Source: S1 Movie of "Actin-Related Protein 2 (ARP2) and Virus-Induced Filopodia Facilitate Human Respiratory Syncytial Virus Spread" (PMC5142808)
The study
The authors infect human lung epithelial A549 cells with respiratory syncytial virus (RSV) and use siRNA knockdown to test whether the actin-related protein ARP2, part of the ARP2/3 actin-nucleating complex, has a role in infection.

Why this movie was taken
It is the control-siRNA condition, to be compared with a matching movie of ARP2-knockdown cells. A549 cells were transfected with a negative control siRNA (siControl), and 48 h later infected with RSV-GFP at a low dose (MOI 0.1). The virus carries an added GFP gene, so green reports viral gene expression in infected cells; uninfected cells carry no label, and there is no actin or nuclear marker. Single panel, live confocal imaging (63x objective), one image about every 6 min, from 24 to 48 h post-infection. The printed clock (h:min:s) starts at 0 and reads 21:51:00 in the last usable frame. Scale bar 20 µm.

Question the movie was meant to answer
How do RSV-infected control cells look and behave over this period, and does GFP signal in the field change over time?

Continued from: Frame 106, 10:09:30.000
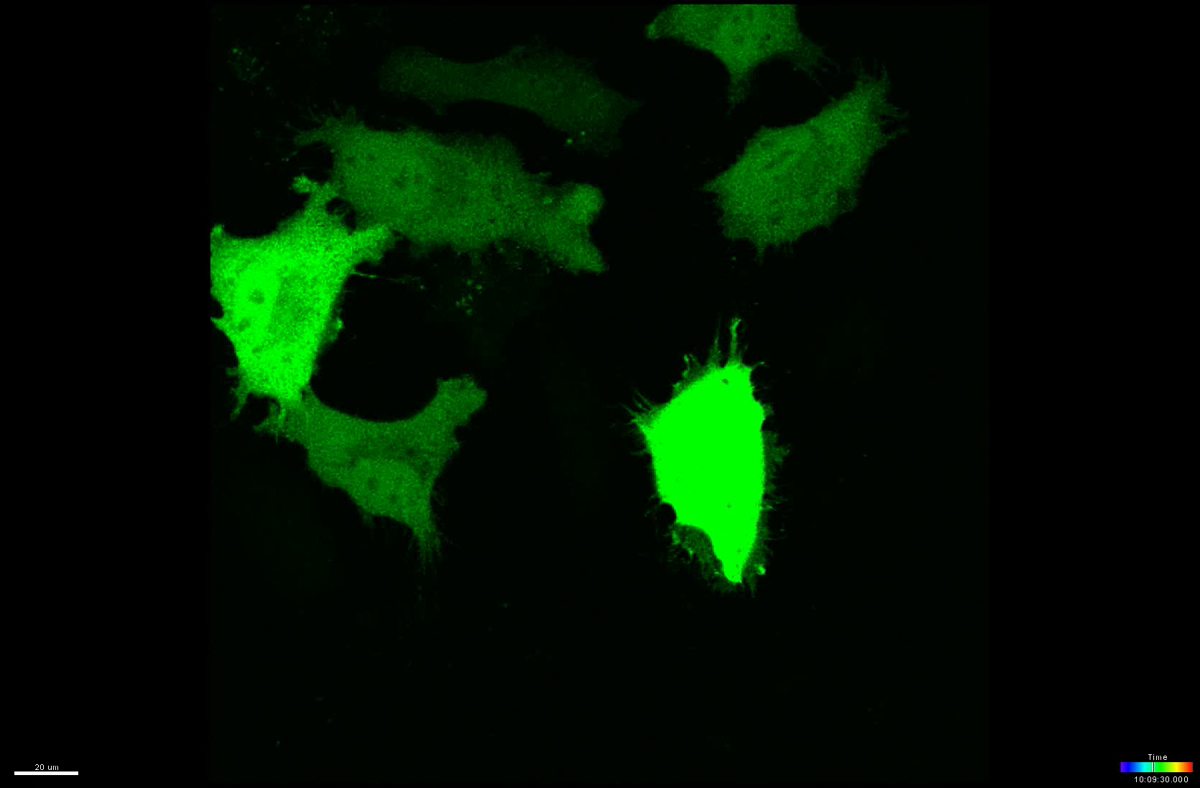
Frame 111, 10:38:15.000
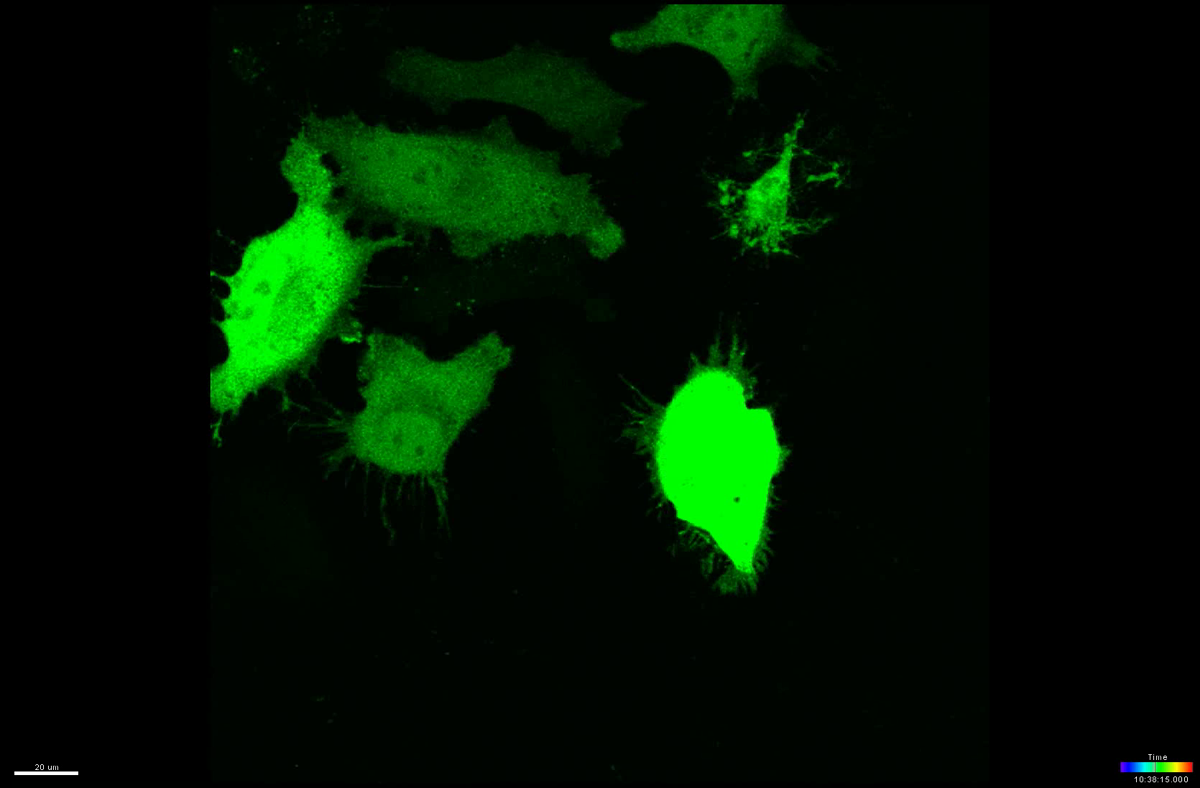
A fourth infected cell has collapsed. The lower of the late-emerging pair contracted from a spread body to a blebbed ball between 10:09 and 10:15, stayed compact until about 10:26, then sent out branched, beaded processes by 10:38. Dying monocytes make similar beads-on-a-string protrusions during apoptotic disassembly (PMC4490561), and the first two collapsed cells here branched before fading, so this is probably apoptotic disassembly rather than respreading.

Survivors keep exchanging contacts. The lobed cell and the one below pulled apart: their junction thinned to strands by 10:32, and the lower cell drew up its rear, leaving retraction fibres, while pushing a second lobe from its front. The dim neighbour's forked front resolved into one lobe.

A barely detectable cell now surrounds the specks. It was absent at 9:52 but present as a whole, already moving body by 10:03, so it more likely crawled out from beside or beneath its neighbours than began expression there; infection from the recent remains is unlikely so soon.

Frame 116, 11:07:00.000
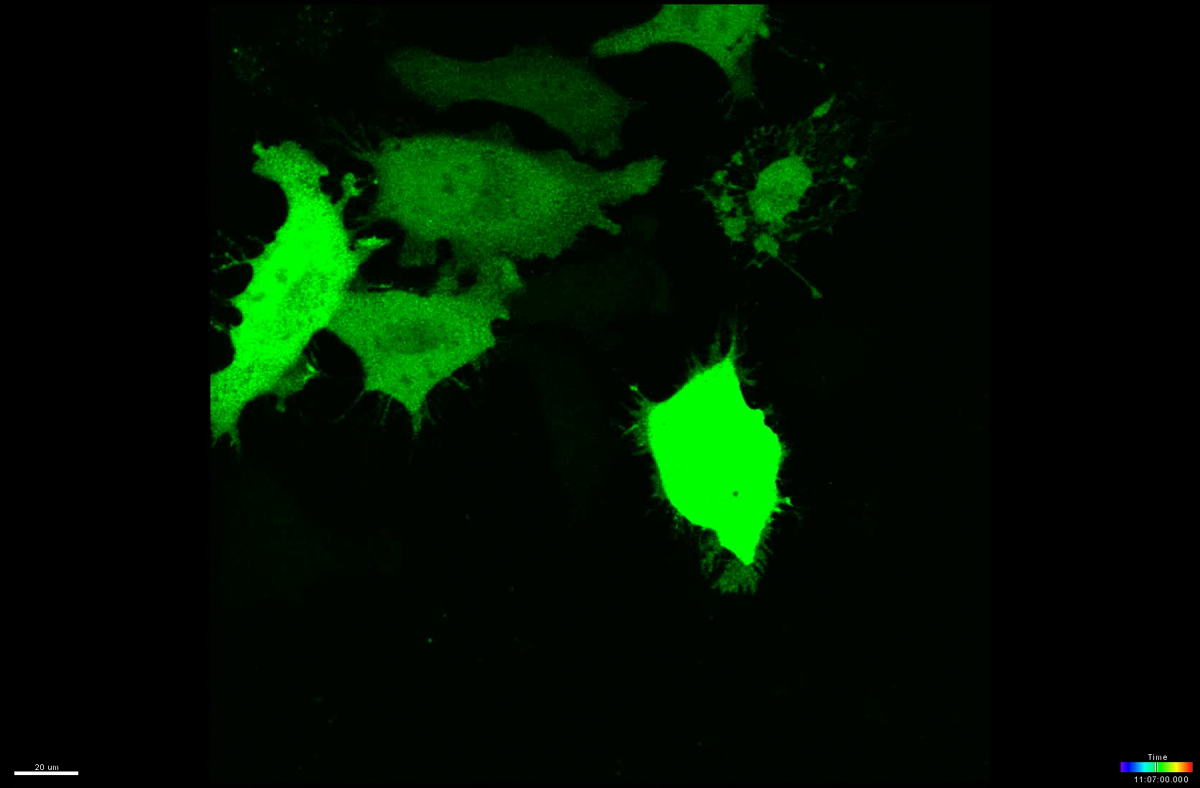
The fourth collapsed cell is breaking up, which strengthens the apoptotic reading and makes respreading unlikely. One beaded process lengthened to roughly 40 µm by 10:50, meeting a thin new lamella of the other late-emerging cell, then thinned and broke up by about 11:01. Another fine strand grew from the opposite side as the core rounded amid many small bodies. The core has also dimmed, through thinning, material lost to fragments or leakage; GFP cannot show whether these fragments carry virus.

The lower motile cell turned back to the lobed cell, rejoining it by 10:50, so its separation lasted only about 20 minutes and my contact-redirected reading is weakened. It then pulled its rear forward some 20 µm, probably by myosin contraction, and sent a lobe to the dim neighbour. The lobed cell meanwhile lost its upper contact with that neighbour and pushed a new lobe away.

The barely detectable cell's margin advanced without clear brightening, favouring crawling over new expression, whereas the long, very faint cell beside the brightest one brightens in place.

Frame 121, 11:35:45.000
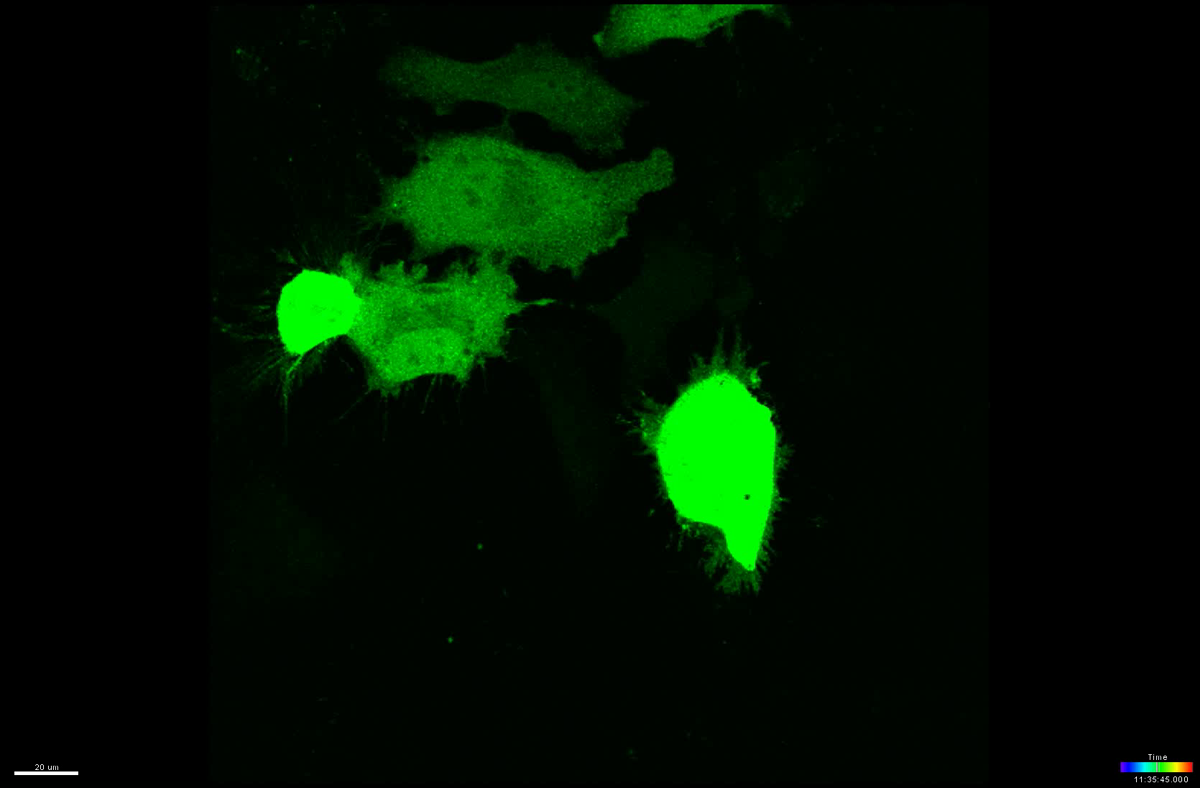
The fourth collapsed cell has probably passed from apoptotic break-up into membrane failure. By 11:12 its beaded processes had rounded into smooth, separate bodies around a two-lobed core; these then faded together largely in place, losing about nine-tenths of their GFP by 11:35. Such fading favours GFP leakage, as in secondary necrosis, and matches how the first two collapsed cells vanished, although focus loss could contribute.

The lobed cell then rounded abruptly, the fifth to do so. It was still spread at 11:24, narrowed to a wedge with one trailing process by 11:30, and became a smooth ball about 25 µm across by 11:35, amid retraction fibres. Without the blebs of earlier collapses, mitotic rounding is as plausible as early death. Its thickening alone could explain the brightening.

The lower motile cell kept touching it while sending a thin process toward the barely detectable cell. Its brighter, dark-spotted crescent is probably the nucleus, lying near its lower margin. Survivors therefore still protrude while neighbours disintegrate.

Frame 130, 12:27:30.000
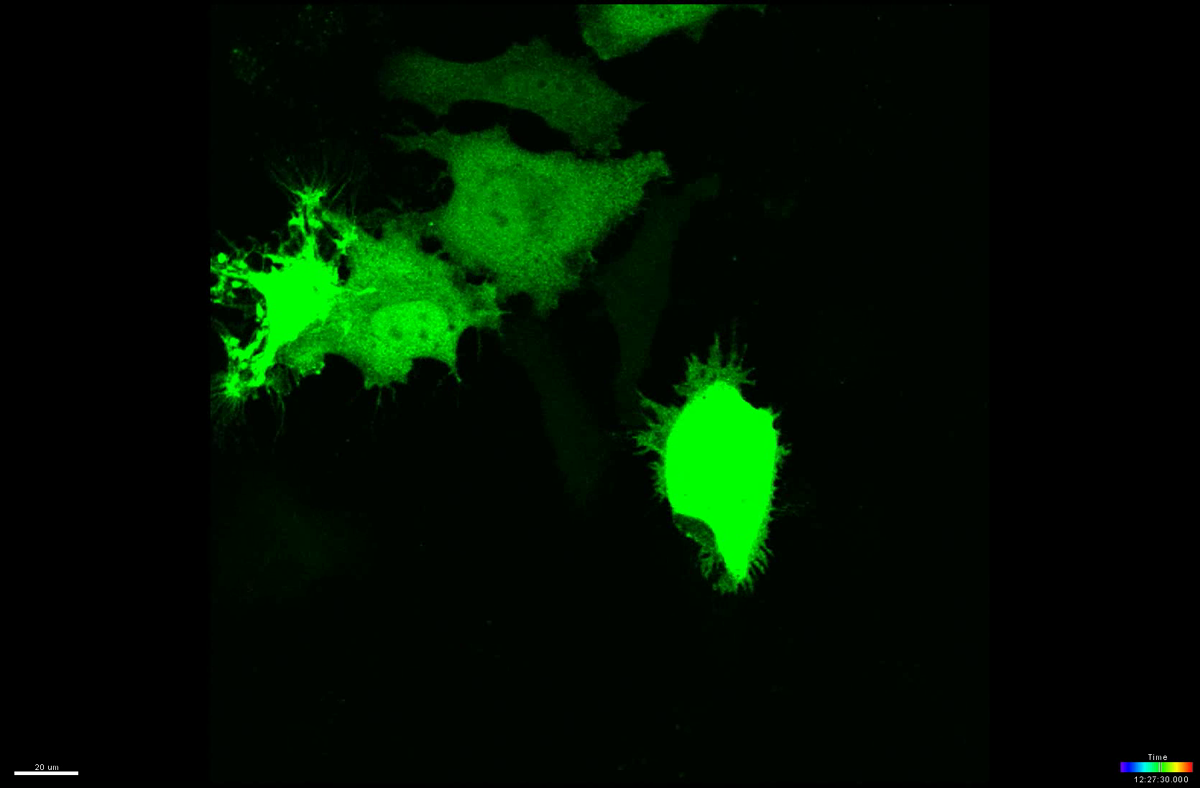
The rounded infected cell is probably disassembling, and mitosis now looks unlikely. Its smooth ball turned knobbly by 11:47, then from about 11:58 sent out beaded, branching processes that had merged into a perforated, angular body by 12:27, with no cleavage or paired daughters visible. The processes end in brush-like spikes over the area where its retraction fibres lay, so re-adhesion along surviving anchors is possible. However, the first, second and fourth collapsed cells also branched before breaking up, which makes apoptosis the likelier reading; whether this core persists or fragments should separate the two.

The lower motile cell withdrew its thin process from the barely detectable cell and rejoined the dim neighbour, whose lower margin spread toward it while its rear thinned into strands. Its brighter oval now clearly resembles a nucleus with dark nucleoli, consistent with free GFP entering through nuclear pores. The barely detectable cell crawled toward the brightest cell and drew into a narrow spindle; any brightening could come from that narrower shape. The brightest cell only remodelled its margins.

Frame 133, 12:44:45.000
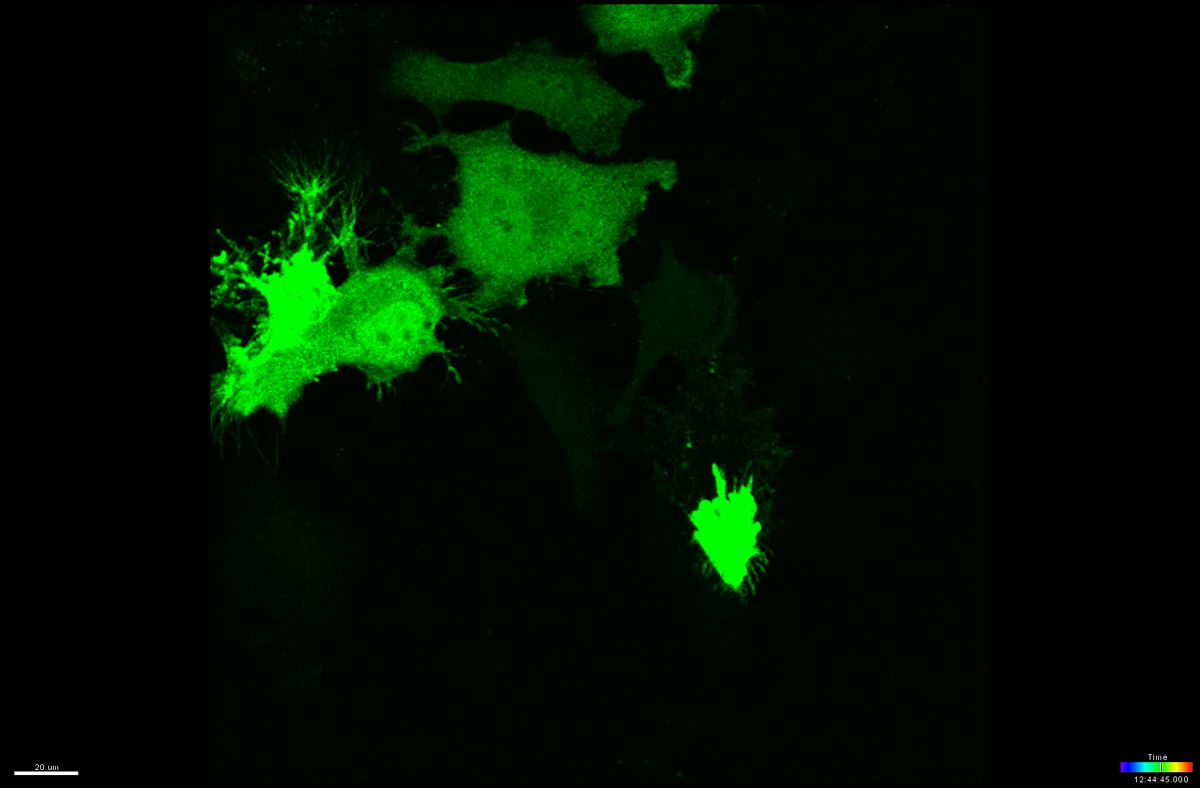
The brightest infected cell has now collapsed, the sixth to contract abruptly in this field. It held its spread shape until 12:39, then by 12:44 drew into a knobbly wedge at its lower tip, leaving retraction fibres and GFP specks across its former footprint. Intact spikes at that tip suggest adhesions held there while actomyosin contraction tore the rest loose. Early apoptosis is likely given the earlier sequences, but one frame cannot exclude reversible retraction. Field GFP falls here without any drop in viral transcription being implied.

The core of the branched cell persists, with finer, brush-ended processes. That does not show recovery, because the first and second collapsed cells held a similar branched form for an hour or more before fading. The lower motile cell sent a broad lobe alongside it while its rear contact with the dim neighbour was drawn into strands.

The very faint cell that had crossed the earlier specks fanned out a lamella beside the brightest cell before it collapsed, so the collapse did not trigger it. The cell at the upper edge pushed out a lobe with a GFP-rich rim, probably a ruffle.

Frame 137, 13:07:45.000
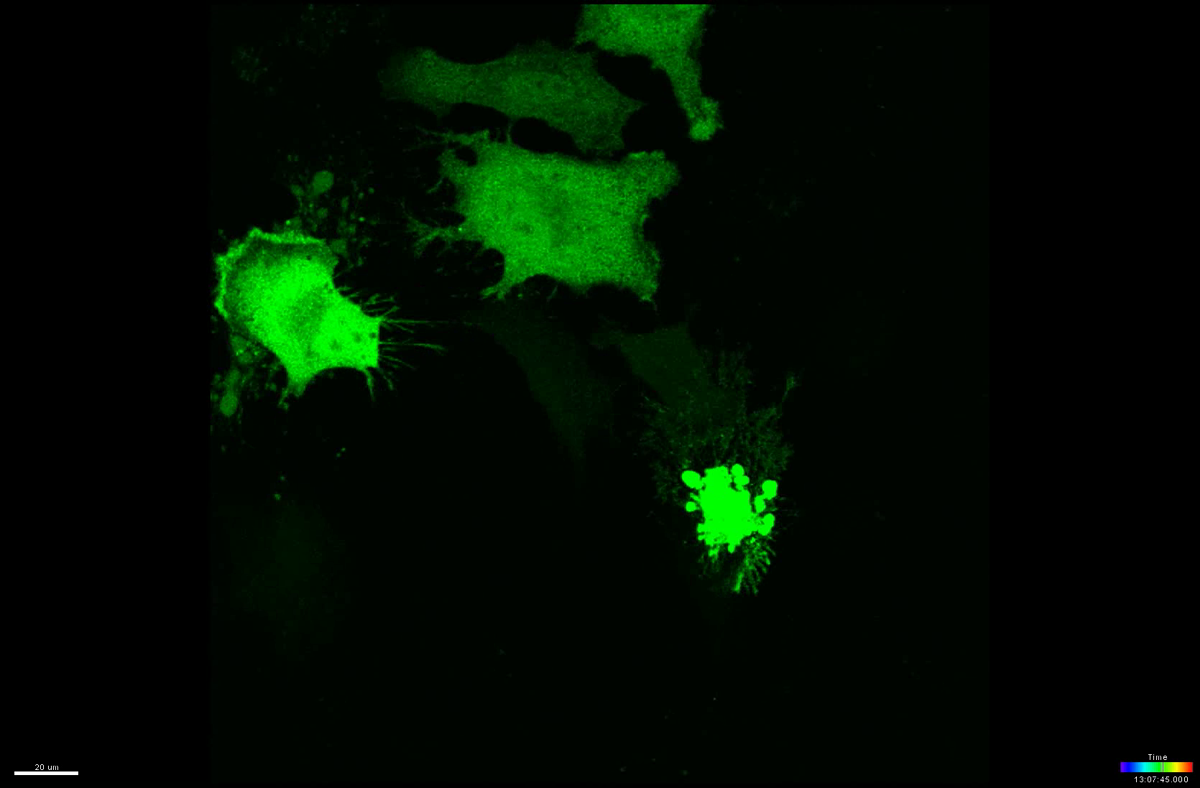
The branched infected cell has probably died. Its core and brush-ended processes persisted until 13:02, then by 13:07 the processes had become dim, rounded bodies and the core was no longer distinct. That resembles the late fading of the first, second and fourth collapsed cells and suggests GFP leaking through failing membranes.

The lower motile cell took over the site. GFP-filled cytoplasm appeared on the far side of the core by 12:56-13:02, probably this cell's lamella passing beneath or over it, and now ends in a GFP-rich, ruffle-like rim. Its opposite side let go of the dim neighbour, leaving retraction fibres. It is also brighter; thickening could explain this, but engulfment or RSV F-driven fusion could too. Only one nucleus is clear, so neither is shown.

The newly collapsed cell sprouted rounded blebs by 12:50 and kept them, making apoptosis likelier. The very faint cell advanced into its footprint, and a second faint cell, its lower tip just detectable beneath the bright cell before the collapse, now shows on the far side. The upper-edge cell extended its lobe by about 15 µm.

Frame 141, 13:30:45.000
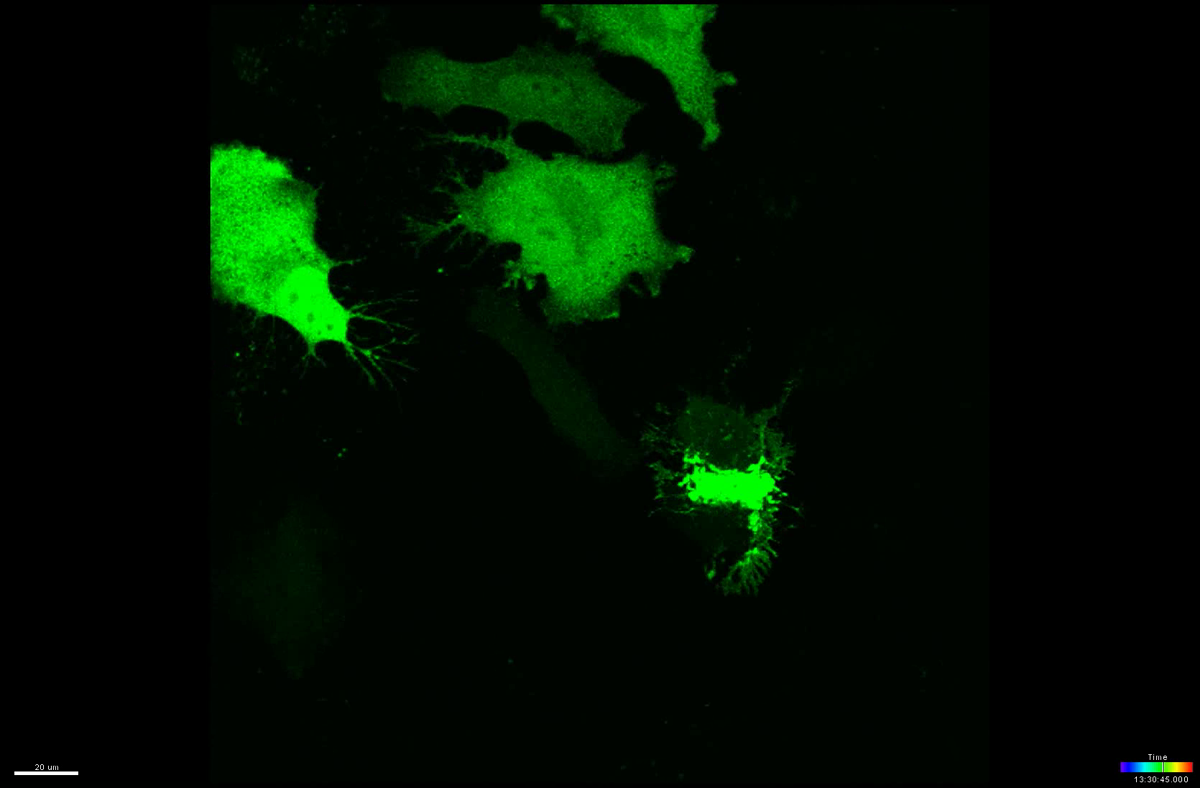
The lower motile cell is now clearly polarised and crawling away from the remains it crossed. Its ruffle-like front advanced roughly 25-30 µm, breaking into lobes around 13:19-13:25 before broadening again, while its nucleus, with dark nucleoli, trailed and its rear thinned into branching retraction fibres. Such a front fits ARP2/3-driven protrusion, though actin is unlabelled. The rounded bodies around it disappeared by 13:13, probably through lysis or detachment, though uptake is possible. The cell kept brightening while spread, so thickening alone explains this less well; the single clear nucleus still gives no support for fusion.

The latest collapsed cell lost its rounded blebs by 13:25 and became a ragged band with a beaded, brush-ended process, entering the branched phase that preceded break-up in earlier cells. The very faint cell drew in its rear on one side of the band. The dim cytoplasm on the other side is probably the second faint cell, already there before the collapse, rather than the first crawling under or over the remains.

The dim neighbour pushed out a new lower lobe, and the upper-edge cell broadened.

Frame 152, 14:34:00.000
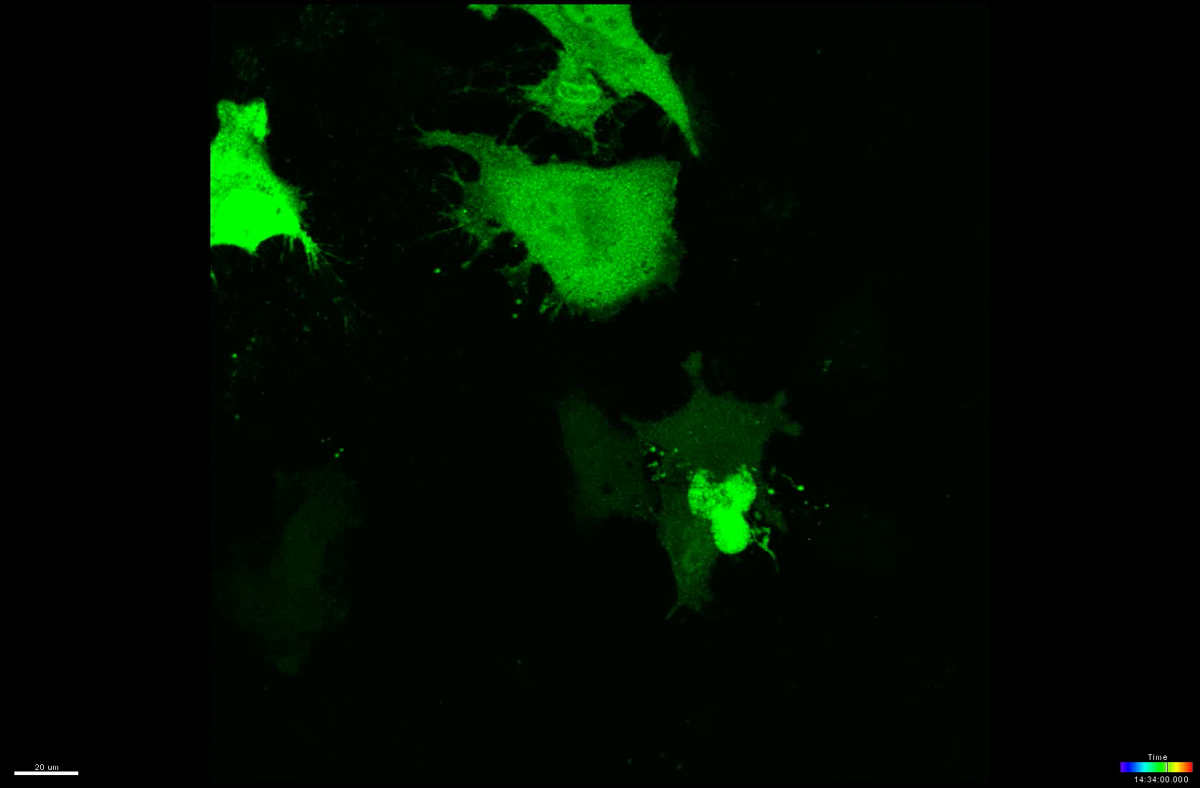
The sixth collapsed cell has now broken up, which supports apoptosis. It shed its beaded process as droplets by about 14:00 and drew into a compact block, then by 14:34 split into one smooth bright body and several dimmer, granular ones. Branching is therefore not obligatorily the last step. The two faint cells flank the remains on either side and look slightly brighter, through rising viral expression or uptake. The long, faint cell that had emerged in place crawled about 30 µm to their flank and spread, so these remains do not repel neighbours.

Between 13:59 and 14:05 the dim, elongated cell below the upper-edge cell pulled in both ends, leaving retraction fibres: a seventh abrupt contraction. It is spiky and folded rather than blebbed, so death is unproven, and thickening explains its brightening. It now overlaps the upper-edge cell; fusion is not shown.

The polarised cell with the trailing nucleus moved roughly 30 µm toward the field's edge. Its anchored tail stretched, then retracted after 14:22, leaving faint fragments.

